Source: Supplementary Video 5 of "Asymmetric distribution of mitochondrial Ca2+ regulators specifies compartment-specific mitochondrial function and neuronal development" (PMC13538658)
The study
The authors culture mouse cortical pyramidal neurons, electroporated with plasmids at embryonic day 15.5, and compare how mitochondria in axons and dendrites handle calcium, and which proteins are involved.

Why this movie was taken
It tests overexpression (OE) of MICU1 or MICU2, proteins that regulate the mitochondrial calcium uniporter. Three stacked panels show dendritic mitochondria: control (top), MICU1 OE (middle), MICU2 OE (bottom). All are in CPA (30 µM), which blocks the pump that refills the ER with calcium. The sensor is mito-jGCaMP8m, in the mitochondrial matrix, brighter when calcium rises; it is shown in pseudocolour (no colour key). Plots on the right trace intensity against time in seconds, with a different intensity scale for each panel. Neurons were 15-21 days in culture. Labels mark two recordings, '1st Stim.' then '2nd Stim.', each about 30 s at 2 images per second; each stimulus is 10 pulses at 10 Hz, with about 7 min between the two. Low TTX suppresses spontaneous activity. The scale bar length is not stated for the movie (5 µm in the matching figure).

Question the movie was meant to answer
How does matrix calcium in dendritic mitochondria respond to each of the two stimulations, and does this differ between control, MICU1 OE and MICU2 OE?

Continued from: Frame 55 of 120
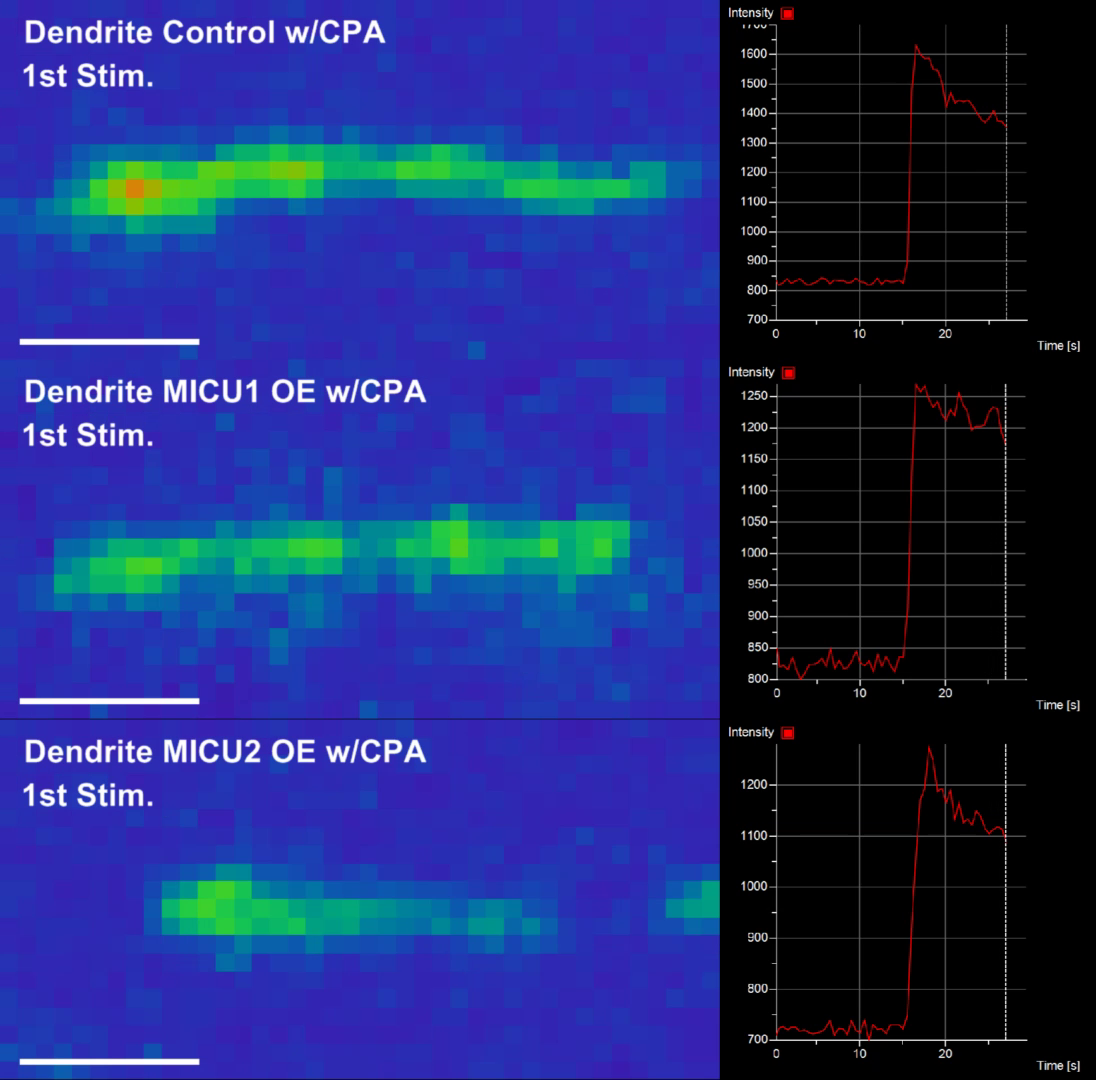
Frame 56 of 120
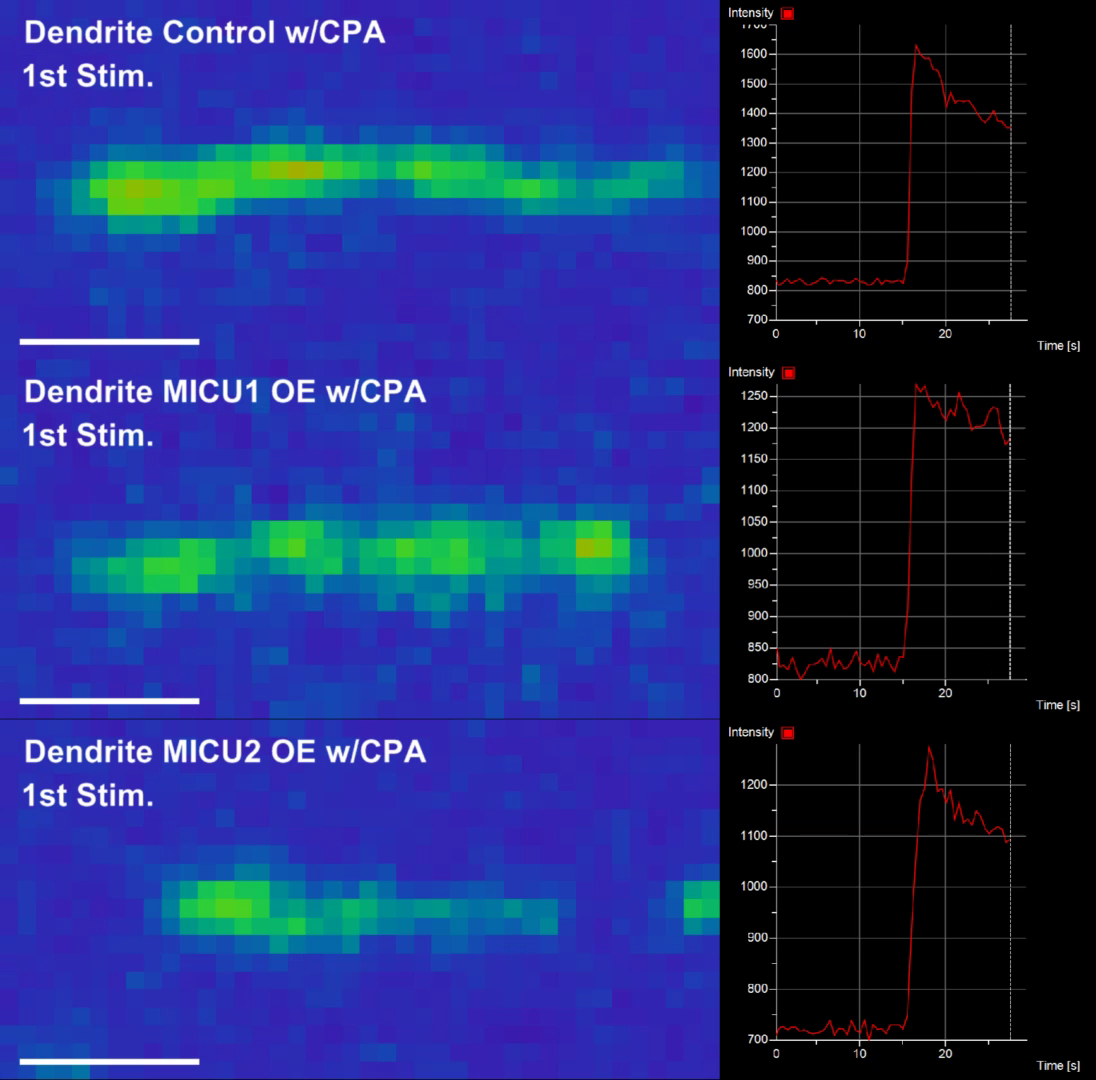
Matrix calcium is almost unchanged over this half second, so export is still only slightly ahead of any remaining uniporter entry. At 27.5 s mito-jGCaMP8m sits near 1350 in control, 1175 with MICU1 OE and 1090 with MICU2 OE, all within noise of the previous sample. MICU1 OE stays at its new low instead of swinging back up, which modestly supports a real, slow decline.

The MICU1 OE mitochondria now look like a chain of brighter segments. One dim stretch near the middle was already present half a second ago, so it could mark a boundary or thin region between mitochondria, but the other gaps are new and the trace is steady, so this is not evidence of fission. The brighter spot at the end of that chain, and the fading of the brightest control spot, are likewise best read as noise, not local uptake or release.

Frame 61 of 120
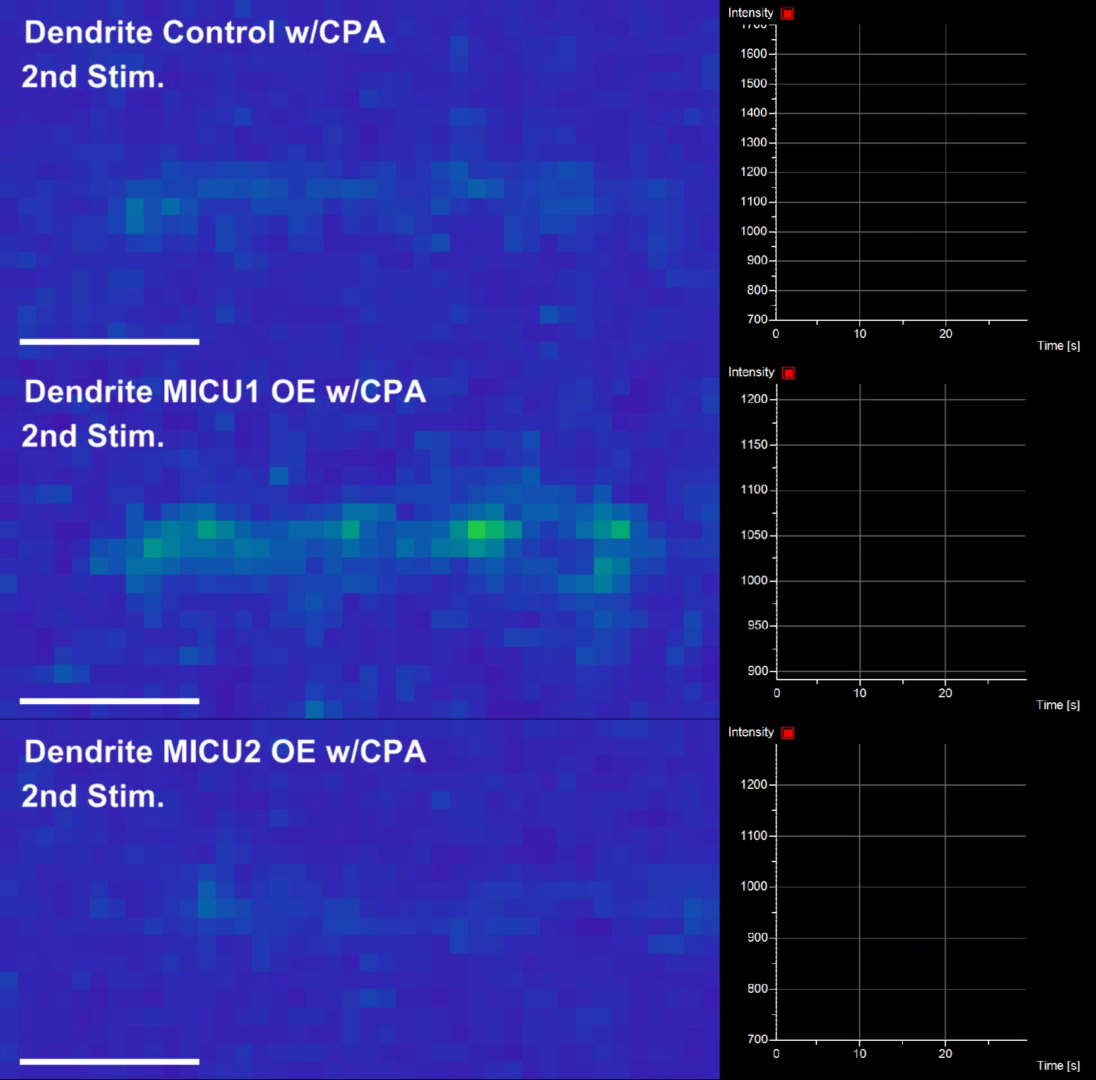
The control and MICU2 OE mitochondria have cleared most of the calcium from the first train during the unfilmed gap of about 7 min, so their export still works in CPA, although the gap hides how long clearance took. At the end of the first recording, mito-jGCaMP8m was still near 1340 in control, 1195 with MICU1 OE and 1070 with MICU2 OE, far above rest, as predicted. As the second recording opens, control mitochondria are again a faint line and MICU2 OE mitochondria are barely visible.

The MICU1 OE mitochondria stay visibly brighter than at their first rest. Their traces are empty, but this panel's intensity axis now starts near 890, above the earlier resting 800 to 850, which also suggests a raised baseline. Incomplete clearance or continuing entry, perhaps from calcium leaking out of the ER, could explain it, but so could a focus shift. Extra MICU1 would be expected to hold the uniporter shut at rest, so this is not a simple gatekeeping effect.

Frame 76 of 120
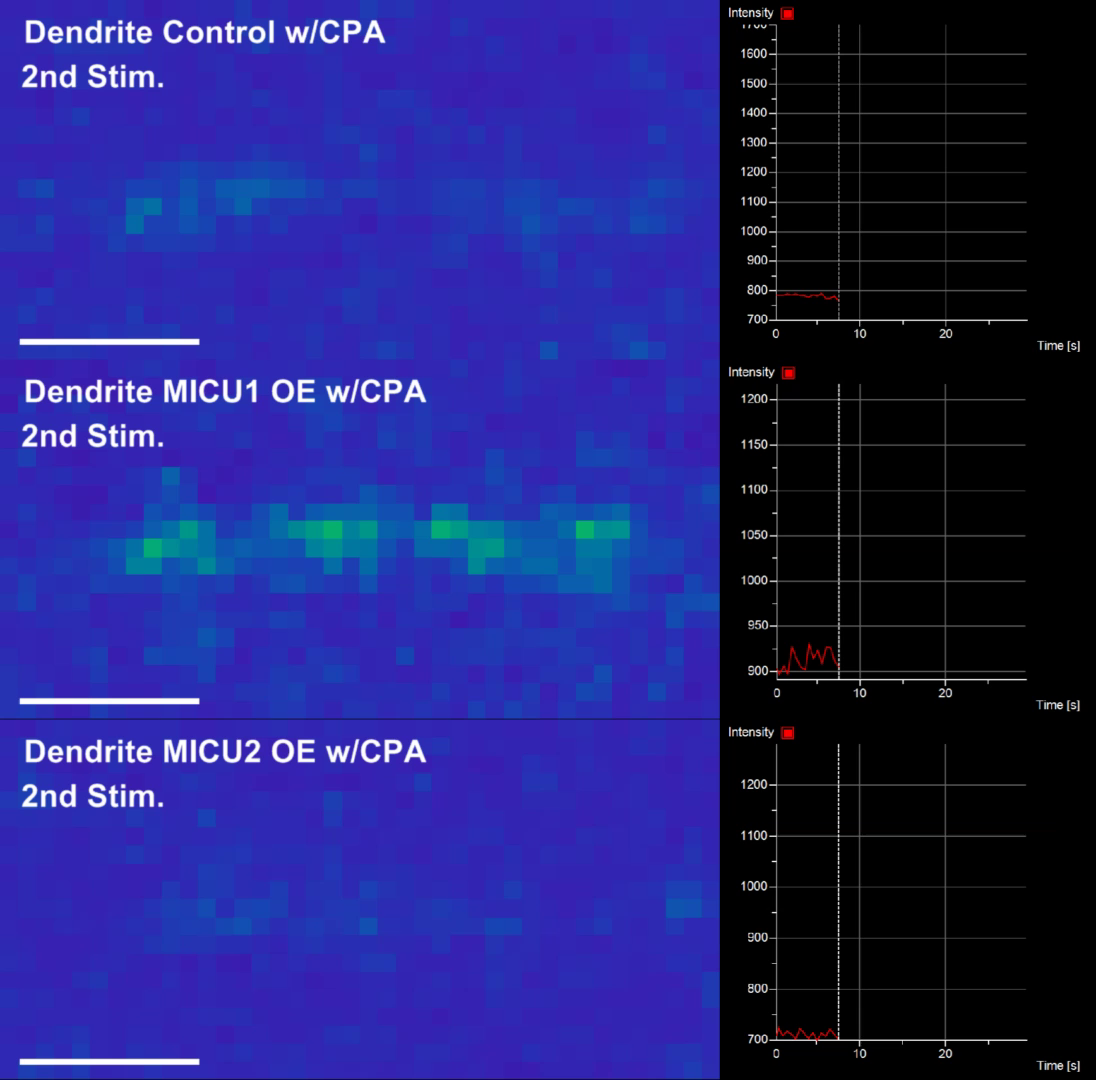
Matrix calcium is at rest again in the control and MICU2 OE dendrites, while the MICU1 OE mitochondria hold a steady, higher baseline. Mito-jGCaMP8m sits near 780 in control and 710 with MICU2 OE, at or slightly below the first-recording levels of about 830 and 720. Clearance there therefore looks complete, rather than mostly complete as I wrote earlier. Slight bleaching or focus drift could explain the small shortfall in control. The tapering end that faded early is no longer visible even at rest, so it had probably moved out of focus rather than simply exported faster.

The MICU1 OE trace fluctuates between about 900 and 930, confirming the raised baseline, by roughly 80 units or nearly a fifth of its first rise. Above background the same mitochondria are almost twice as bright as at first rest, yet the line is no narrower, which makes a simple focus shift less likely without excluding it. The baseline shows no downward trend over 7.5 s, which fits a new balance of entry and export, although very slow clearance would also look flat. Its small peaks are no larger than its earlier resting noise, so they do not indicate spontaneous uptake. No dendrite shows a second response yet.

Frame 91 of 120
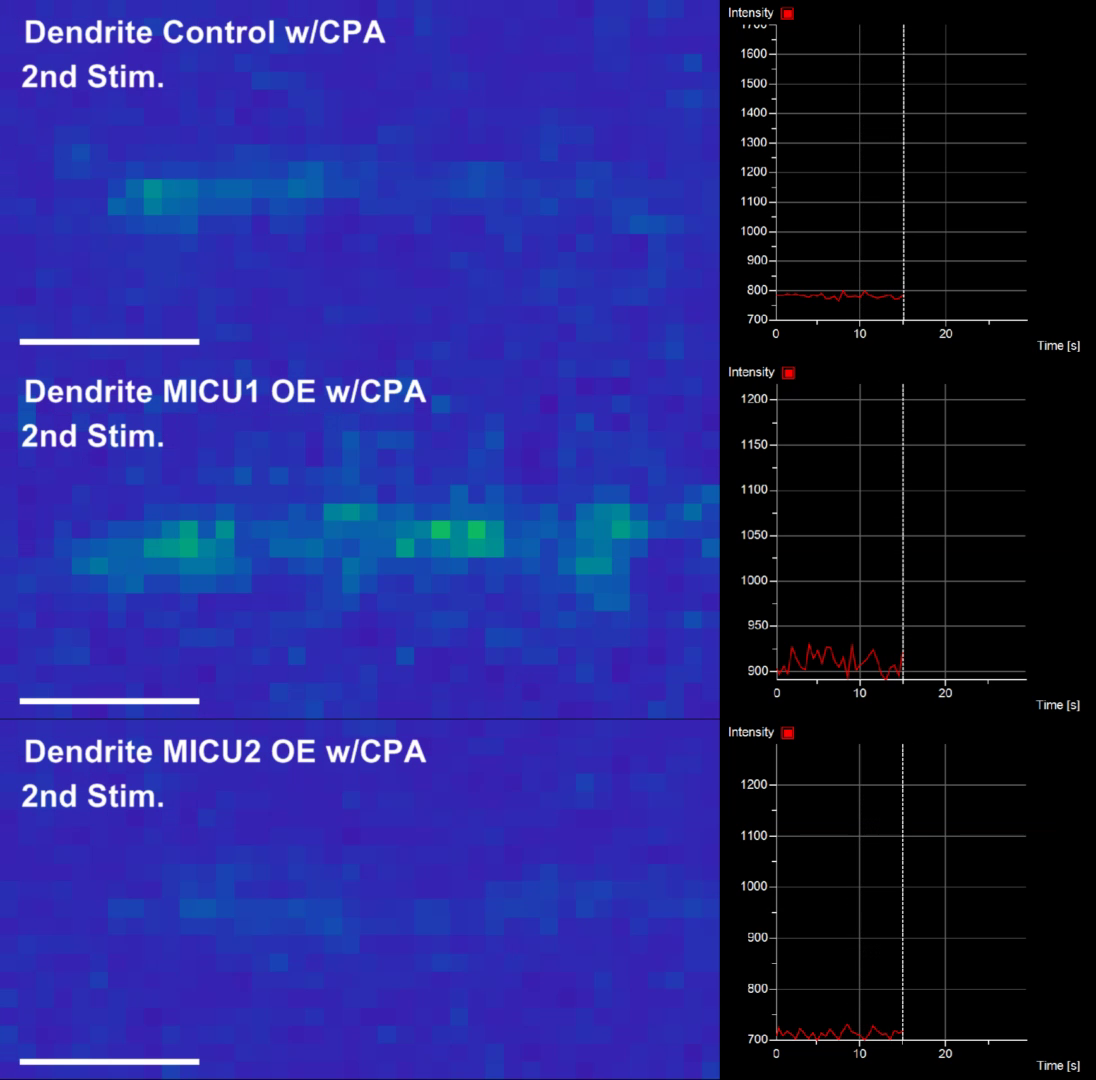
Matrix calcium stays at rest in the control and MICU2 OE dendrites through 15 s, and holds at its raised level with MICU1 OE, so entry and export probably remain balanced in all three. Mito-jGCaMP8m stays near 780 in control and 710 with MICU2 OE. With MICU1 OE it fluctuates between about 890 and 930, and its latest upturn is within that noise. The first responses appeared just after this time, so the second train has probably not yet acted.

The MICU1 OE mitochondria lost about a fifth of their first rise in roughly 10 s. At anything like that pace, 7 min would have been ample to finish clearing, so leftover calcium is now a weaker explanation for their raised baseline. A new steady balance, perhaps with more resting entry, fits better, though a focus shift is not excluded. The bright patches along this dendrite flicker in fixed places without any sustained rise in its trace, so they do not show local uptake.

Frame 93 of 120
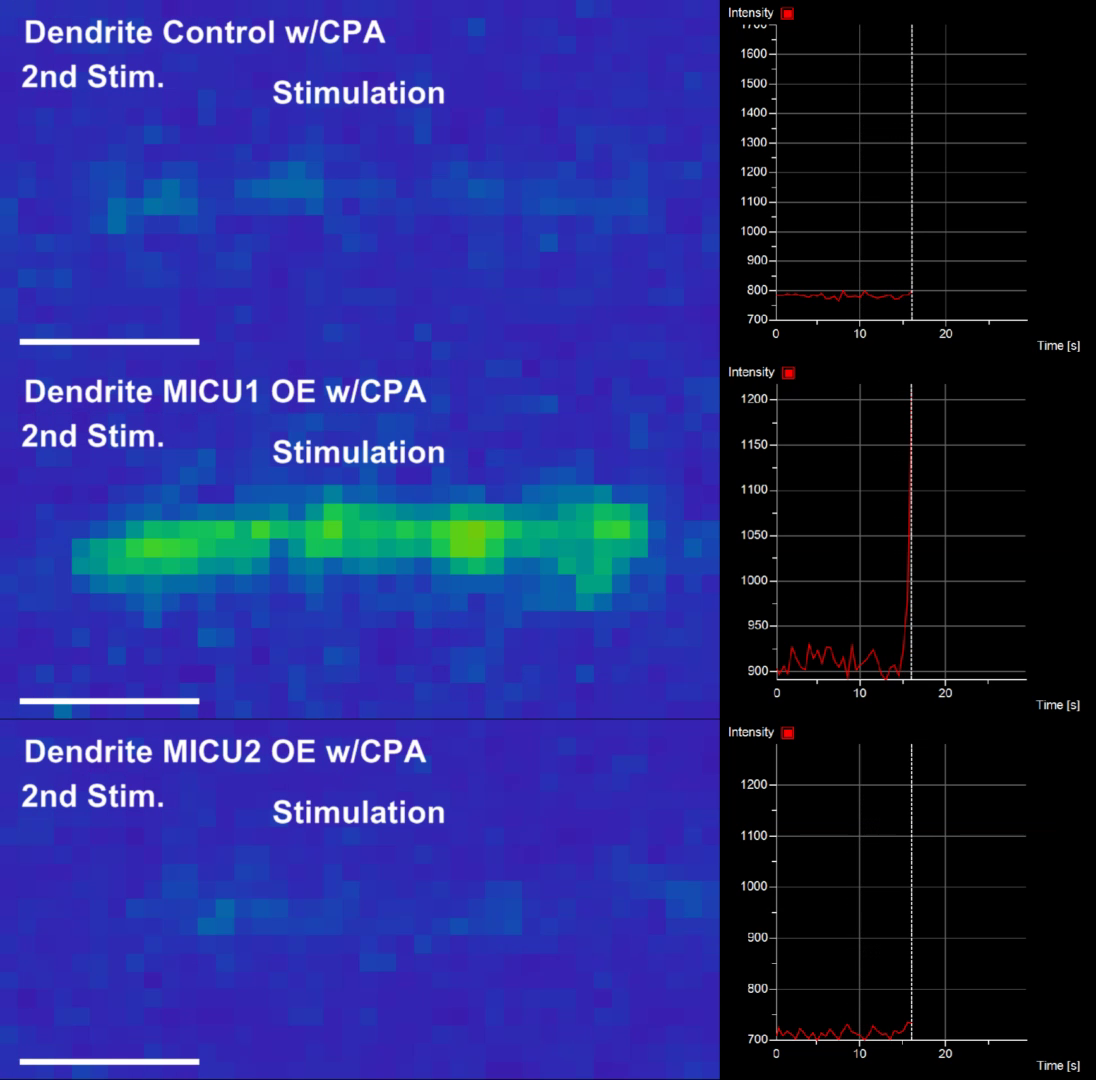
Matrix calcium now rises steeply only in the MICU1 OE mitochondria; the MICU2 OE mitochondria take just a first small step, and control stays at rest despite the second train. With MICU1 OE, mito-jGCaMP8m reaches about 975 at 15.5 s and 1210 at 16 s, brightening along the whole mitochondrial line. That gain of about 300 roughly matches its first response at this time. MICU2 OE sits about 20 to 25 units above its baseline, near 735, in both samples, barely above noise but along both its main segment and its extension. Control (about 795) remains within noise. The first train had already taken control and MICU2 OE to about 1480 and 930.

The first train may have drawn on residual ER calcium that CPA then kept from being replenished. My earlier inference that uptake does not need SERCA refilling therefore holds only for the first train. Extra MICU1 probably lets the uniporter open on the smaller calcium signal from plasma-membrane entry: in other work, MICU1 homodimers open it at about half the calcium that MICU1-MICU2 heterodimers need (PMC7055370). Slow uptake with MICU2 OE, or failed spikes or lost matrix potential in control, remain possible, since cytosolic calcium is not shown.

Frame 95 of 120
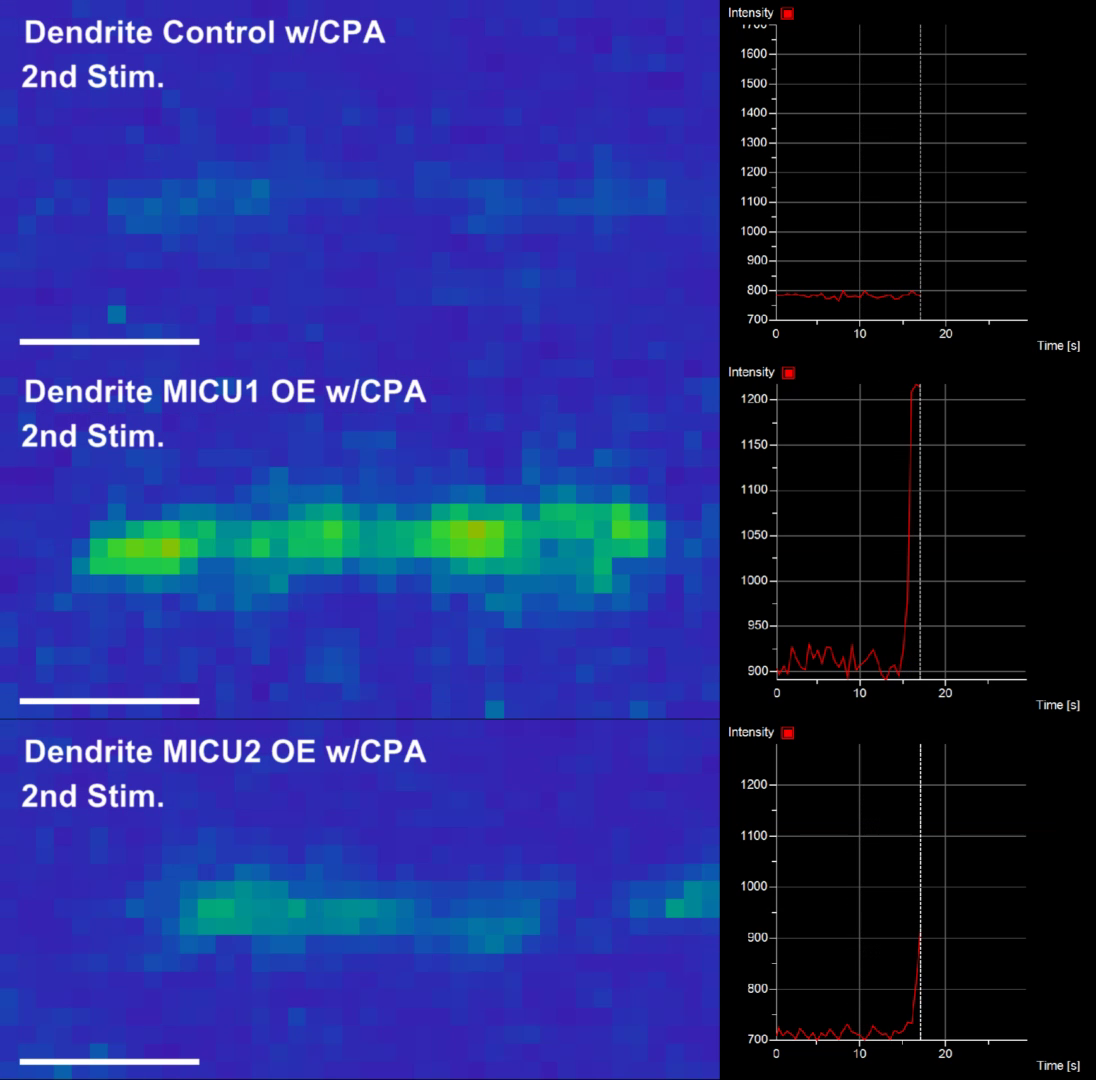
The MICU2 OE mitochondria are now taking up calcium steeply too, later than in the first train, so extra MICU2 also accompanies a second response. Mito-jGCaMP8m climbs from about 735 at 16 s to 800 and then 910 at 17 s, after the stimulation label has gone. It brightens in the same main segment, extension and separate segment as before. The first train had reached about 1155 by now. Because a small step was already present during the train, the delay lies mainly in the steep phase. A smaller or slower cytosolic rise, or a higher MICU2-set threshold, could delay the uniporter's full opening; late ER release or lingering spikes are alternatives.

Uptake with MICU1 OE has nearly stopped, levelling near 1215, about 300 above its raised baseline against roughly 440 in the first train. Entry is probably already balanced by export and buffering.

Control mitochondria remain near 785, making a merely delayed response less likely. Either protein may therefore help preserve uptake, though failed spiking in this one control dendrite is not excluded.

